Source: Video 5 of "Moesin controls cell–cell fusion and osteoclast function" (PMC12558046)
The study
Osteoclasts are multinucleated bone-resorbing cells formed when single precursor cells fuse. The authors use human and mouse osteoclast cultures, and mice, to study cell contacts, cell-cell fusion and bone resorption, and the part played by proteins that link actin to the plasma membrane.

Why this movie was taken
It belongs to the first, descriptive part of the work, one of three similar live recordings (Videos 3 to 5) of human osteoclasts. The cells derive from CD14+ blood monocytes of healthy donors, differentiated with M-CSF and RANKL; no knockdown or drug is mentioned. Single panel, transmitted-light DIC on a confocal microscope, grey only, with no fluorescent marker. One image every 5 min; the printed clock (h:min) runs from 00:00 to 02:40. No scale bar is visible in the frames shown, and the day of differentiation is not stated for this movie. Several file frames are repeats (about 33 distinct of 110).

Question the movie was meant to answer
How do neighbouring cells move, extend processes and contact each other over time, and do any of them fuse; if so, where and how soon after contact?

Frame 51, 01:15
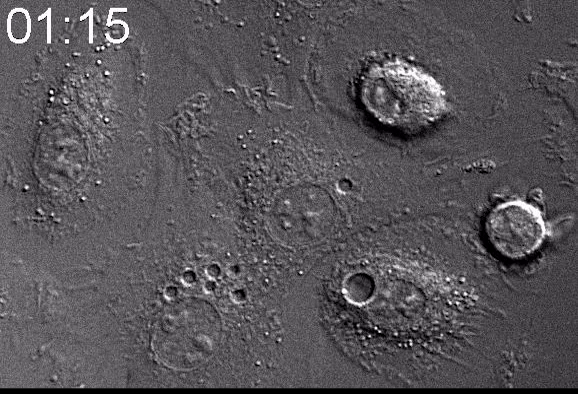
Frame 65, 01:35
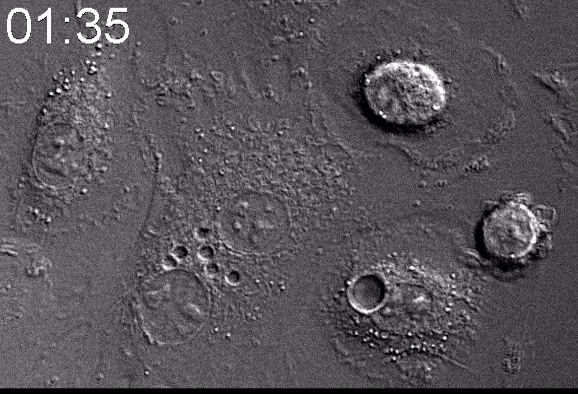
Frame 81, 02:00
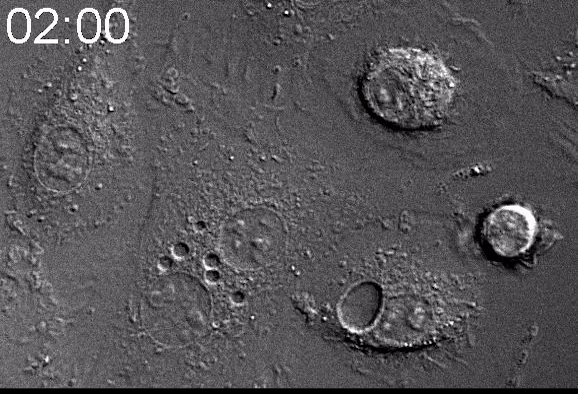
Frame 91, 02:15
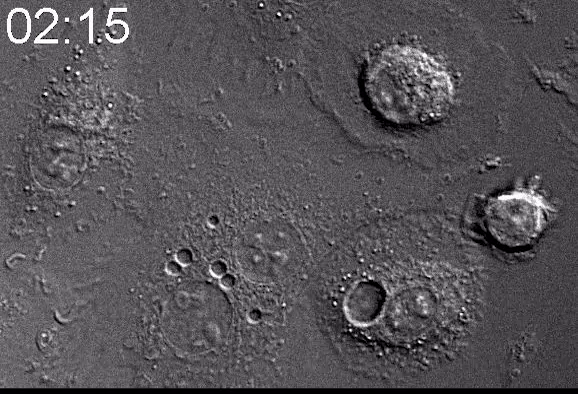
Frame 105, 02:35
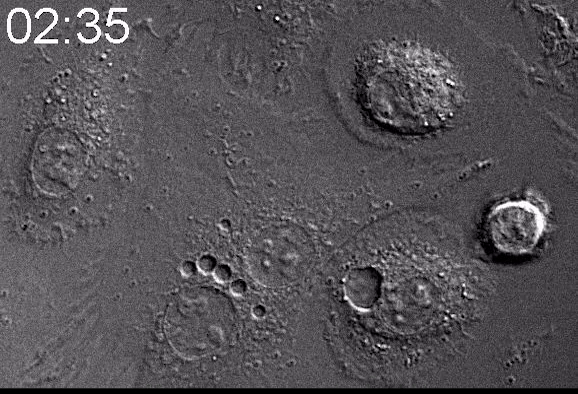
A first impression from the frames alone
Probable broad-face fusion on the flank of the central cell, not at its ruffling front. Seen: from 01:05 to 01:15 the central cell's convoluted ruffles advance into the space between the oval and left-hand cells, while its nucleus veers toward the lower-left cell. Between 01:25 and 01:35 its oblique granular margin facing the lower-left cell disappears, its granules disperse, and no boundary reappears there up to 02:40. The two nuclei later shift together. Known: broad contacts are a frequent fusion route in human osteoclast cultures. Inference: if the cells fused, they did so on the side or rear of the polarised cell after the front ruffles had subsided, so the most active protrusion was not the fusion site. A calmer flank cortex, with different actin-membrane linkage, could be more permissive. Overlap of thin cells remains possible.

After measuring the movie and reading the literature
Two bone-eating cells merge after the tube withdraws
In one unlabelled pair of human osteoclast precursors, shown in the paper as fusing from a thin tube, the tube shrinks back with no contact visible and the cells appear to merge about half an hour later across a broad strip.

What cannot be tested comes first: there is no dye, membrane label or z-stack, so fusion of this single pair is inferred, and nothing here tests a cause or a cortical mechanism.

The first reader proposed that two precursors fused at a calm flank at 01:25-01:35, after front ruffles had subsided. The pair probably does fuse (about 75%), but not when or where stated. Until 00:50 the nuclei stay about 32 µm apart and a clear strip separates the cells. The central nucleus then moves toward the lower-left cell. By 00:55-01:05 the strip is a continuous granular corridor, and the lower-left cell loses relief between 01:00 and 01:05. No border reappears there to 02:40, while the border of an unfused neighbour stays or returns as a visible line. Afterwards the nuclei drift together while that neighbour hardly drifts. This is weaker evidence than it looks: the pair has the highest raw step correlation of 15 (0.65), but after jitter removal two separate cells correlate just as strongly.

The edge that vanishes at 01:25-01:35 is real, but it faces empty substrate, not the partner. The face closed before or with the ruffling, toward the cell's direction of travel (1 degree off at first, 39 later). The quiet-flank idea is not supported, and a rear or flank merger is seen in 0 of 2 other movies.

The paper uses this pair in Fig. 1E as "hOCs fusing from a TNT", with nuclei marked as fused in a panel matching video clock 01:00. Fusion is therefore already reported. The attribution is less secure. In 4 of 4 images from 00:05 to 00:20, a strip at blank-substrate level separates tube and partner (12 of 12 profiles). Its blank core is only 1-1.6 µm, less than I first judged by eye. The tube is a stub by 00:40 and a gap remains at 00:45-00:50. A faint thread from the tip reaches the bottom of the frame, so contact out of view, or through an invisible lamella, is possible. In Videos 3 and 4 processes lie where the cells join, so this one pair does not overturn the paper's wider claim. Panels labelled 25 min apart match frames 20 min apart. Figs. S3 and S4 do not show this event.

Broad-contact fusion is well known in these cells: 45% of events, against 6.7% at tube tips, and leading-edge contact is a main route. What is left as new is one sequence in one pair. Two-colour imaging every 20-30 s with a membrane label and a wider field would decide it.

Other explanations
1. Overlap of two thin cells without fusion (about 25%). For: no content marker; no vacuole transfer is shown; correlation is not specific. Against: no edge in the corridor for about 95 min, shared outline, net co-drift, and a visible oval-C border.

2. Fusion started by the tube, with visible merging delayed, as the paper implies (about 25%, given fusion). For: the gap is only 1-1.6 µm at its blank core; a thread runs toward the frame edge; a hidden or out-of-view contact could prime fusion. Against: no visible contact in 4 of 4 images, withdrawal, and a clear gap at 00:45-00:50.

3. Fusion at 01:25-01:35 at a calm flank, as first read (about 20% for that timing; under 10% for a rear or quiet flank with a distinct cortex). For: left edge and granules do change then, and at 01:15-01:35 the face lies 39 deg off the displacement. Against: that edge is off the internuclear face, and the face closed earlier.

4. Focus, drift or compression artefact: rejected. Jitter is small and neighbours keep their edges.

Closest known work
Nearest: PMC6221100 (opened, passages read): time-lapse of human CD14+ osteoclasts; broad contact surface 45%, phagocytic cup 43%, tip of tube 6.7%, from top 5.2%. Same: cell type and broad-contact route. Left as new: only the sequence in 1 pair (tube withdraws, gap remains, broad merge), in the very pair a paper offers as TNT fusion.

PMC7554939 (opened, passages read): review; lamellipodial/broad contact 40% of human fusions, leading edge 64% in RAW264.7. Same: an advancing margin is a main fusion site, against "not the front". Differs: no such single-pair sequence in the passages read.

PMC12558046 (source, opened): same event, attributed to a TNT.

PMC8429379 (opened, passages read): review by the source group; TNTs likely take part in early stages of fusion.

PMC7589811 (opened): review; the passages returned hold nothing on fusion route.

PMC5550915 (zipper-like structure) and PMC3349023 (fusion and fission): search listings only, not opened.

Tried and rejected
- Step correlation as proof of fusion: C-LL is highest of 15 pairs raw (0.65), but with jitter removed the unfused top-left pair reaches 0.70-0.82; kept only as weak support.
- Thresholded-texture distance from tube tip to LL: failed, all joined (0 px); replaced by profiles.
- Dark-line depth, LL-C against oval-C: vacuole rims dominated, uninformative; the border comparison rests on images.
- Texture boxes at flank and face: only shading was useful, since nuclei and vacuoles enter late.
- Internuclear texture minimum: cannot separate contact from fusion; the tube raises it at 00:10-00:20.
- Vacuole transfer: C's vacuole is not seen at 01:25 and the LL cluster stays about six, so no transfer is shown.
- Front versus flank: ruffles lie up-left and the partner down-left of travel, both on the forward side.

